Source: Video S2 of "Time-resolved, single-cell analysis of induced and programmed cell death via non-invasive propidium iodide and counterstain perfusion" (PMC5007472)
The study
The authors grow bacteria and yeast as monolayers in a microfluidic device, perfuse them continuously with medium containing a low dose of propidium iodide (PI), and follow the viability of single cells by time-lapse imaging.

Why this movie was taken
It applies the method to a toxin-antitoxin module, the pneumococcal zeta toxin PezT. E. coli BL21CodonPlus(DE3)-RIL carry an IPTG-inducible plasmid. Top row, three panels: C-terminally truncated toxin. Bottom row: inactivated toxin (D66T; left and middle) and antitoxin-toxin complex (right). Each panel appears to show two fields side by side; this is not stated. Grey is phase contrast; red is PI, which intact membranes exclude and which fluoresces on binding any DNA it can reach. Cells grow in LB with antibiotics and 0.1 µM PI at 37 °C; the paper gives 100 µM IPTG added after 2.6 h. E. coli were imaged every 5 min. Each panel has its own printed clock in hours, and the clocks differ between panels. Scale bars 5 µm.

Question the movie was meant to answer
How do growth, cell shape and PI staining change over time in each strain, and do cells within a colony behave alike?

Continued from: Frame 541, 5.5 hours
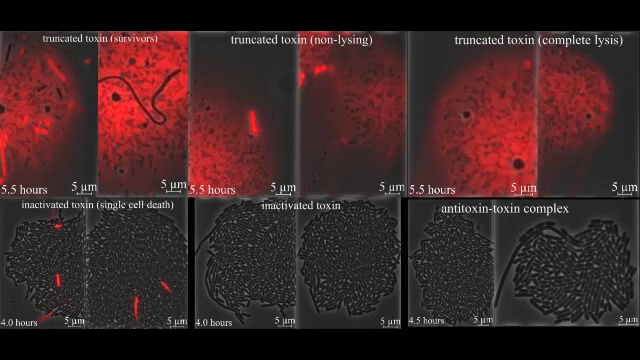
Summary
PezT kills growing E. coli by phosphorylating UDP-N-acetylglucosamine, whose product inhibits MurA and stops wall precursor synthesis (PMC3062530), probably while hydrolases keep cutting the wall. Founders of all strains built mostly short-rod microcolonies, doubling about every half hour, until about 3 h. One slow founder filled with PI before induction, from 1.9 h, without bursting. After planned IPTG at 2.6 h, truncated-toxin colonies kept growing almost as fast as controls to 3.2 h. They showed local lysis by 3.1 h, widespread gaps by 3.5 h and near-collective collapse at 3.6–3.9 h, with bulged and rounded cells among the rods, leaving PI-stained haze and probable ghosts. A few rods and filaments outlasted this. One filament emptied at 4.0 h, its neighbour stretch filled with PI by 4.5 h, and another emptied at 5.3 h; the longest stayed dark and apparently arrested to 5.5 h. Control colonies stayed cohesive to 4.0 h (inactivated toxin) and 4.5 h (left antitoxin-toxin field). Three round bodies in the complete-lysis and left survivors chambers sit unchanged from 0.1 h and are probably not cells.

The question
The movie answers it partly. Active toxin turns growing colonies into sparse, irregular remnants and PI haze (3.1, 3.6 and 3.9 h). The controls keep expanding as rods and filaments; antitoxin-toxin cells remain PI-negative, and a few inactivated-toxin cells stain within intact outlines (3.6, 3.9 h). Cells do not behave alike: most lyse; some fill with PI inside their outlines, including the slow founder, two swollen cells and an elongated survivors cell; and a few remain dark (3.9, 5.5 h). The "non-lysing" label probably refers to the slow founder, since the movie's legend describes non-lytic death before induction and the colonies in that panel do lyse. Gaps remain: induction is not shown, controls end earlier, the right antitoxin-toxin field stops updating after about 3.7 h, and unstained cells are not proven viable.

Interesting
First, PI lags lysis. The right survivors field loses most of its cells by 3.8 h with almost no haze, yet its PI rises from 3.9 h and is the strongest of all at 5.5 h. Ghosts may hold DNA that binds dye slowly, or PI delivery may differ between fields. The lag is clear, its cause uncertain. Vary PI dose and flow, add DNase, and track a second DNA dye with a cytoplasmic fluorescent protein.

Second, a long filament outlasts nearly all its neighbours without measurable elongation from 4.3 to 5.5 h. Arrested growth is a plausible protection: slow-growing cells are proposed to survive PezT (PMC3062530). Length itself is unlikely to protect, since other filaments failed, controls also filament, and in β-lactam-treated bacteria lysis probability rises with filamentation (PMC10333910). Use tagged PezT and fluorescent D-amino acids, then wash out IPTG to test regrowth.

Third, swollen cells appear by about 2.1 h in one truncated-toxin field, before planned IPTG, and the largest stains faintly at 2.9 h and then gives way to a PI cloud. Leaky toxin is possible, but pre-existing damage is equally plausible. Compare uninduced and glucose-repressed cells, and D66T, over many chambers.

